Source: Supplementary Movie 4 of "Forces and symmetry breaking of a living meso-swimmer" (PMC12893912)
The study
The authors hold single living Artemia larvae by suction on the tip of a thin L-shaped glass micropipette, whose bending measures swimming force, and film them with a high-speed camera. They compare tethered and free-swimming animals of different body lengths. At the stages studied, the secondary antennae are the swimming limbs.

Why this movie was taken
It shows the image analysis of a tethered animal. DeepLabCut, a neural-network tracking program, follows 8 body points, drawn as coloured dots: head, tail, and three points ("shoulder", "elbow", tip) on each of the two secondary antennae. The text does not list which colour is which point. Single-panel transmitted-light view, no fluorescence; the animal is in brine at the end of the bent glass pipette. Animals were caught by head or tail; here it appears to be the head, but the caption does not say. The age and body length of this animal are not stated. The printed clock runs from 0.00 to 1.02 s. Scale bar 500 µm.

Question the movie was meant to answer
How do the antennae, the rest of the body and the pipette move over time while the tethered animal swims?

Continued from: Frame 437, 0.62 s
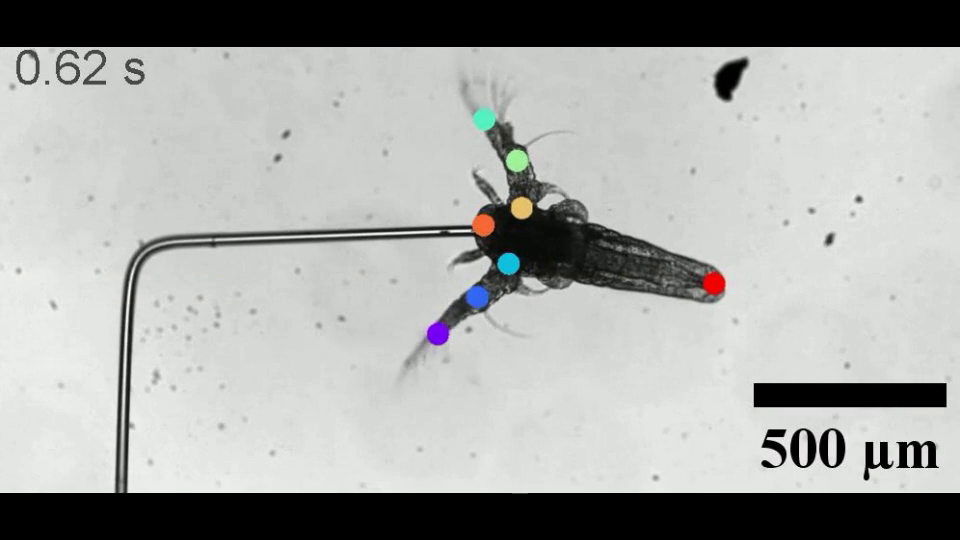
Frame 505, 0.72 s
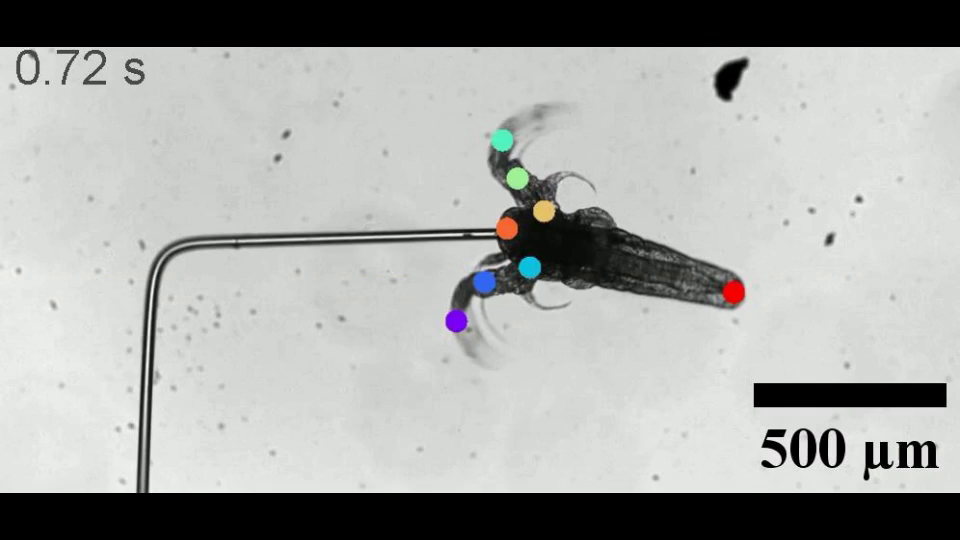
The larva completes its fifth power stroke and launches a more even recovery. Both antennae sweep about 105° tailward, passing broadside with setae fanned. The bases stop by about 0.66 s while the outer parts curl until 0.67 s. The bases then reopen slowly with the tips held back, bending the elbows to about 80°, before whipping forward after 0.70 s. The usual side leads by about 12° at 0.71 s, roughly half its largest lead so far, and by 0.72 s the shoulder-to-elbow parts match within a few degrees. Neither base has overtaken the other, unlike in the second and third recoveries; side-to-side coupling evidently varies between beats.

The mandibular limbs stay spread until about 0.69 s, then sweep tailward and fold by 0.70 s. The head and pipette advance about 40 µm by 0.64 s, recoil about 80 µm by 0.69 s, pause at and after this mandibular sweep, then slip another 15–20 µm as the antennae recover. The pause could reflect slight mandibular thrust, or simply glass near its resting position, since the same pause has followed every stroke. The trunk sways only 2–4°.

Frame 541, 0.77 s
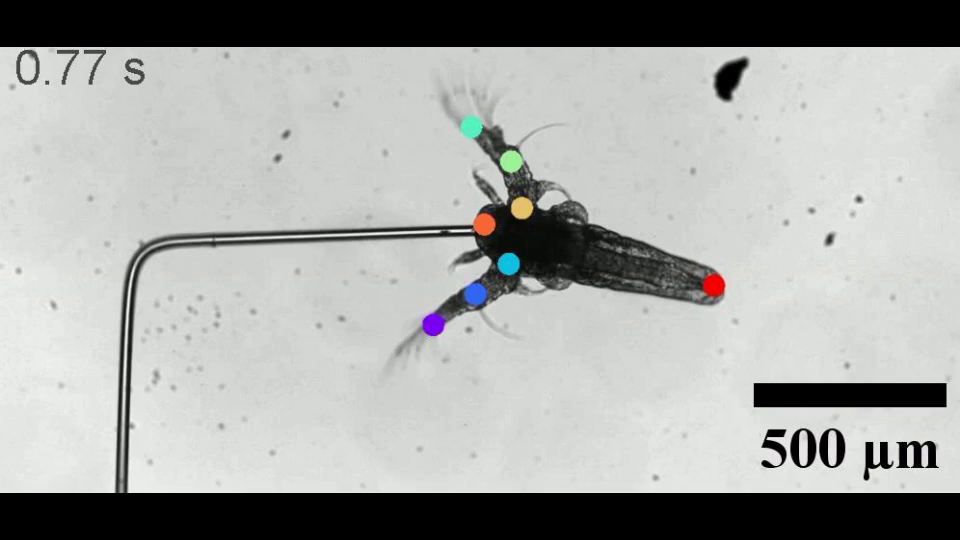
The larva finishes its fifth recovery, turns forward and starts a sixth power stroke, with the two limb bases closely matched. One antenna's outer part is again still curled outward at 0.73 s while the other's is nearly straight, as in every recovery so far. This late unrolling therefore belongs to that limb and does not depend on how unevenly the bases start. Both flank the pipette by 0.74–0.75 s. The bases start opening by 0.75 s while the tips still close slightly, again suggesting that basal muscles launch the stroke. Both limbs then accelerate outward about 45° with setae trailing forward. The forward turn comes about 0.15 s after the last.

The head slips back only a few micrometres in late recovery, then advances about 60 µm with the pipette. The first 15 µm or so precedes tip opening. Glass springback could cause this, but so could the limbs and the water they carry, giving up forward momentum as they stop. The trunk angle holds within about 1.5°, as balanced strokes should allow, and the mandibular limbs stay folded.

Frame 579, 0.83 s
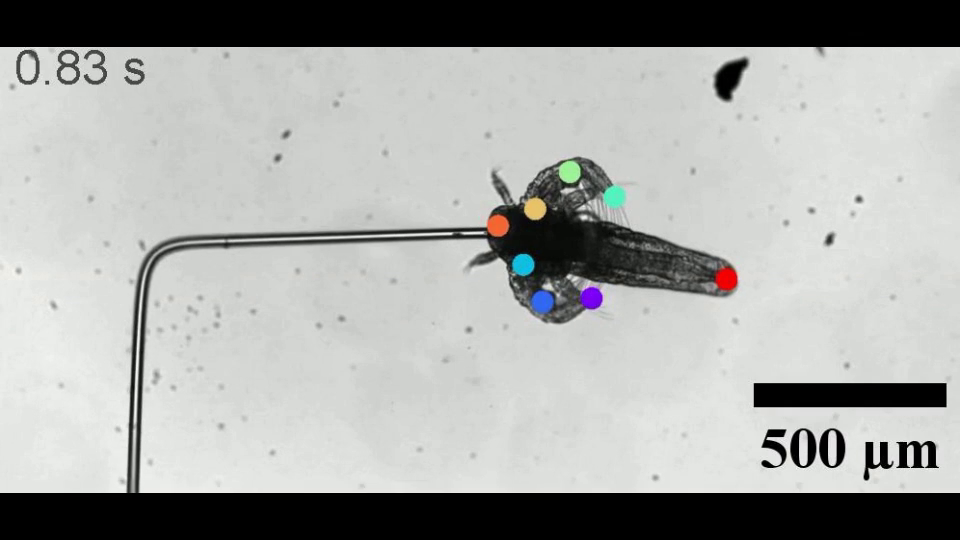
The larva drives its sixth power stroke to the tailward end. Both antennae sweep nearly 115°, about 30° every 0.01 s until 0.80 s, then slow sharply; their setae switch from trailing to a tailward fan around 0.79 s. The bases nearly stop by 0.80–0.81 s while the outer parts curl on, bending the elbows about 70–75°.

The head and pipette advance about 45 µm to a peak near 0.79 s, just past broadside and 0.15 s after the last, then recoil about 80 µm, mostly after 0.80 s. The late curl again fails to hold the glass bent.

The mandibular limbs unfold between 0.79 and 0.80 s and stay spread. They therefore open as the antennae close, probably as a limb pair beating out of phase, readying its own later tailward stroke.

The trunk swings about 3° toward the pipette's line, although both limbs sweep equally. One antenna runs about 10° ahead relative to the trunk, so this small lead, or rebound at the seal, could explain it.

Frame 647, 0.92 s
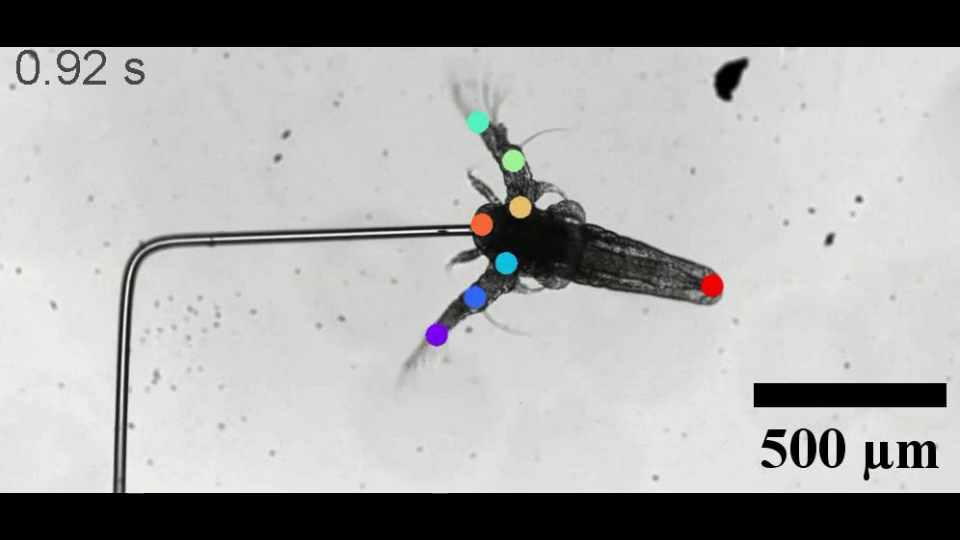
The larva completes its sixth recovery, turns forward and starts a seventh power stroke, with its limb bases closely matched for a second beat running. The antenna that was further tailward reopens first, and by 0.86 s the bases lie within about 10° of each other. Both then swing forward about 70° within about 0.02 s, outer parts and setae lagging. Base timing is thus tighter than in the first and fourth recoveries, although one outer part still unrolls later than the other. The forward turn, near 0.89 s, comes about 0.15 s after the last; the bases then open about 50°, accelerating, with setae trailing forward.

The mandibular limbs sweep tailward and fold by about 0.85 s, again while the antennae move slowly. The head slips only 5–10 µm then, and about 15 µm more during fast recovery. This repeats the earlier pause, but still cannot separate mandibular thrust from glass near rest.

The head then advances about 60 µm, the first 10–15 µm before the antennae open. The trunk tilts 2–3° away by 0.86 s, then stays within about 1.5°.

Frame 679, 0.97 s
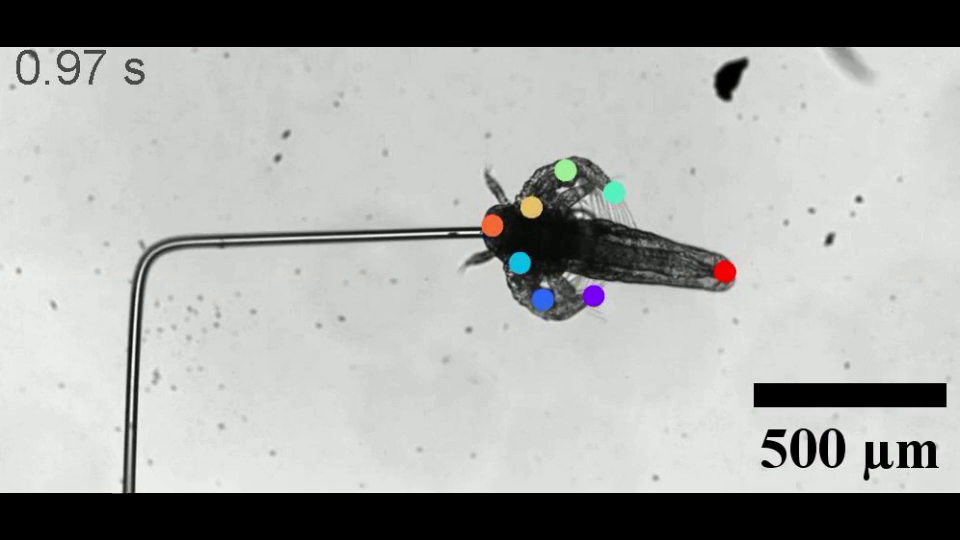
The larva drives its seventh power stroke to the tailward end, repeating the sequence of earlier beats. Both antennae sweep about 105–110°, fastest until 0.95 s, with setae fanning tailward around 0.94 s. The bases nearly stop by 0.96 s while the outer parts keep curling, bending the elbows about 65–70°. The mandibular limbs unfold between 0.94 and 0.95 s and stay spread, so their offset from the antennae is steady, as a regularly phased limb rhythm would give.

The head advances about 35 µm to a peak near 0.94–0.95 s, about 0.15 s after the last, then recoils about 60 µm as thrust fades. All the visible glass shifts by nearly the same distance as the head, so most bending probably occurs along the shank beyond view.

The trunk swings 3–4° toward the pipette's line, mostly after broadside. The same antenna again leads by about 10° relative to the trunk, so a persistent small asymmetry or rebound at the seal could explain the recurring sway.

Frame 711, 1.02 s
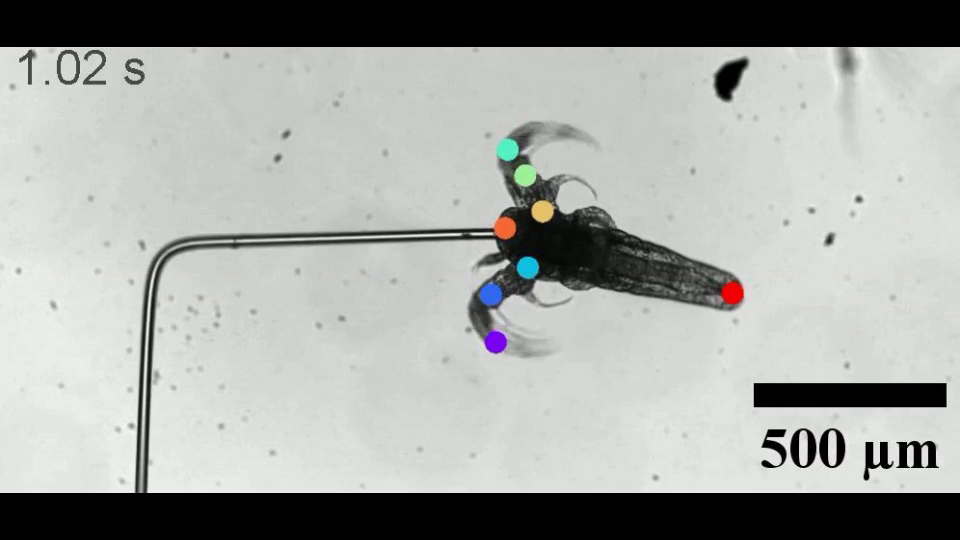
The larva launches its seventh recovery, again proximal first, with both antennae well matched. The bases reopen about 15–20° by 1.00 s while the tips are held back, bending the elbows to just over 80°. They then accelerate, turning about 40° in the last 0.01 s or so, with setae trailing in curved bundles. Relative to the trunk, the bases differ by only about 5° or less from 1.00 s on, and neither side leads. This is the most even start yet, after two recoveries in which one base led by about 10°. One outer limb may be straightening sooner, but motion blur makes that uncertain.

The mandibular limbs sweep tailward around 0.99 s and fold by 1.00 s. The head and pipette recoil about 20 µm by 0.98–0.99 s, hold still until 1.01 s, then slip 10 µm during fast recovery. This pause has recurred, yet slight mandibular thrust and glass near rest remain inseparable.

The trunk tilts 4–5° away from the pipette's line, mostly by 1.00 s, then holds within about 1° through the fast swing. Elastic rebound therefore remains a plausible cause of the sway.

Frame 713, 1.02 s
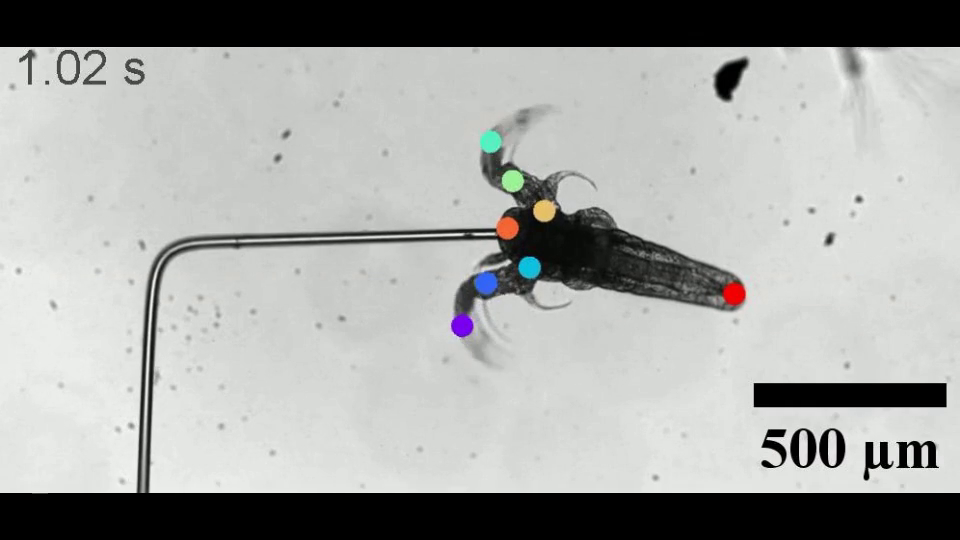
The larva is still in the fast phase of its seventh recovery, with both antennae unrolling from base to tip. Within the same printed 0.01 s, both shoulder-to-elbow sections turn a further 15–20° or so forward. On one side the part beyond the elbow now swings about 35°, faster than its base, so that elbow opens from roughly 60° to 40°. Forward-pulling muscles at the shoulder probably started the swing, while limb inertia, elbow extensors or both now straighten the outer part. The setae still trail, though less hooked toward the trunk. The other limb remains slightly ahead. Relative to the trunk, the bases now differ by about 8°, so coupling is close but not exact; blur makes its outer part hard to measure.

The head and glass slip about 5 µm, consistent with modest recovery drag. The trunk angle holds and the mandibular limbs stay folded. With the clock at its end, this recovery is unfinished, so its forward turn is not seen.

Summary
The larva, held by its head, completes seven antennal power strokes in 1.02 s, one every 0.146–0.152 s (6.7 Hz), with no drift in rate. In each, the antennae leave a forward posture beside the pipette (0.00 s), swing outward with setae trailing (0.77 s), then sweep tailward with setae fanned into paddles. The limb bases stop first while the outer parts curl toward the trunk (0.23, 0.52 s). Recovery starts slowly and base-first; the tips then whip forward with setae trailing (1.02 s). Broad paddles in one direction and curled limbs in the other probably give the net push.

Head and glass move together by roughly 100–110 µm per beat, furthest forward near or just after broadside (about 0.05, 0.195, 0.34, 0.49, 0.64, 0.79 and 0.94 s). They fall back about 85 µm as the antennae close, pause while the antennae are folded, and slip another 15–20 µm in fast recovery. Small mandibular limbs unfold near each thrust peak and sweep tailward about 0.045 s later, in all seven beats. One antenna's base starts recovery first, by up to about 20° in the first and fourth recoveries, 10–14° in the second, third, fifth and sixth, and hardly at all in the seventh.

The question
The movie answers the kinematic question clearly. The antennae repeat a jointed power and recovery cycle (0.00, 0.23, 0.77, 1.02 s). Head and visible glass shift together, furthest forward shortly after broadside; 0.77 s, with the head already well forward, contrasts with 1.02 s, near its rearmost position. The trunk stays fairly straight and sways only a few degrees, usually toward the pipette's line late in the power stroke and away early in recovery.

It answers the force question partly. If the pause marks the nearly unloaded glass, the power stroke pushes it about 85 µm forward and recovery pulls it 15–20 µm back, so each beat gives net forward push. In another tethered larva from the same study, which broke free during filming, the freed glass settled between its swimming extremes, so recovery there did pull it backward past rest. Copepod and barnacle larvae swimming freely also slip backward in recovery (PMC3480368, PMC7671147). Stiffness, damping and the true rest position are not shown for this pipette, so thrust, drag and springback cannot be fully separated. The tracked points also omit the setae and mandibular limbs.

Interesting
1. The mandibular limbs open as the antennae close and sweep tailward while the antennae are slow, with nearly the same delay in every beat. This could reflect a phase-locked rhythm serving feeding, perhaps adding slight thrust. The offset is certain; its function is not, since the pause in recoil at that time may be glass near rest. Particle tracking, or force recording with these limbs immobilised, would test it.

2. The same antenna's base led six of seven recoveries by varying amounts; in the second and third the late starter overtook it before the forward turn. The late starter's outer part nevertheless unrolled later in all six completed recoveries. Beat period stayed constant, so the rhythm is steadier than side-to-side timing. Neural coupling may vary between beats, or unequal loading of the two limbs may matter. This comes from one second of one animal; longer recordings with muscle activity, or loading one limb, would distinguish these.

3. The outer antennae keep curling after their bases stop, while the animal recoils. This may prepare a low-drag recovery, move food inward, or be passive inertia. The motion is certain, its purpose speculative. Varying fluid viscosity and adding food particles would help.

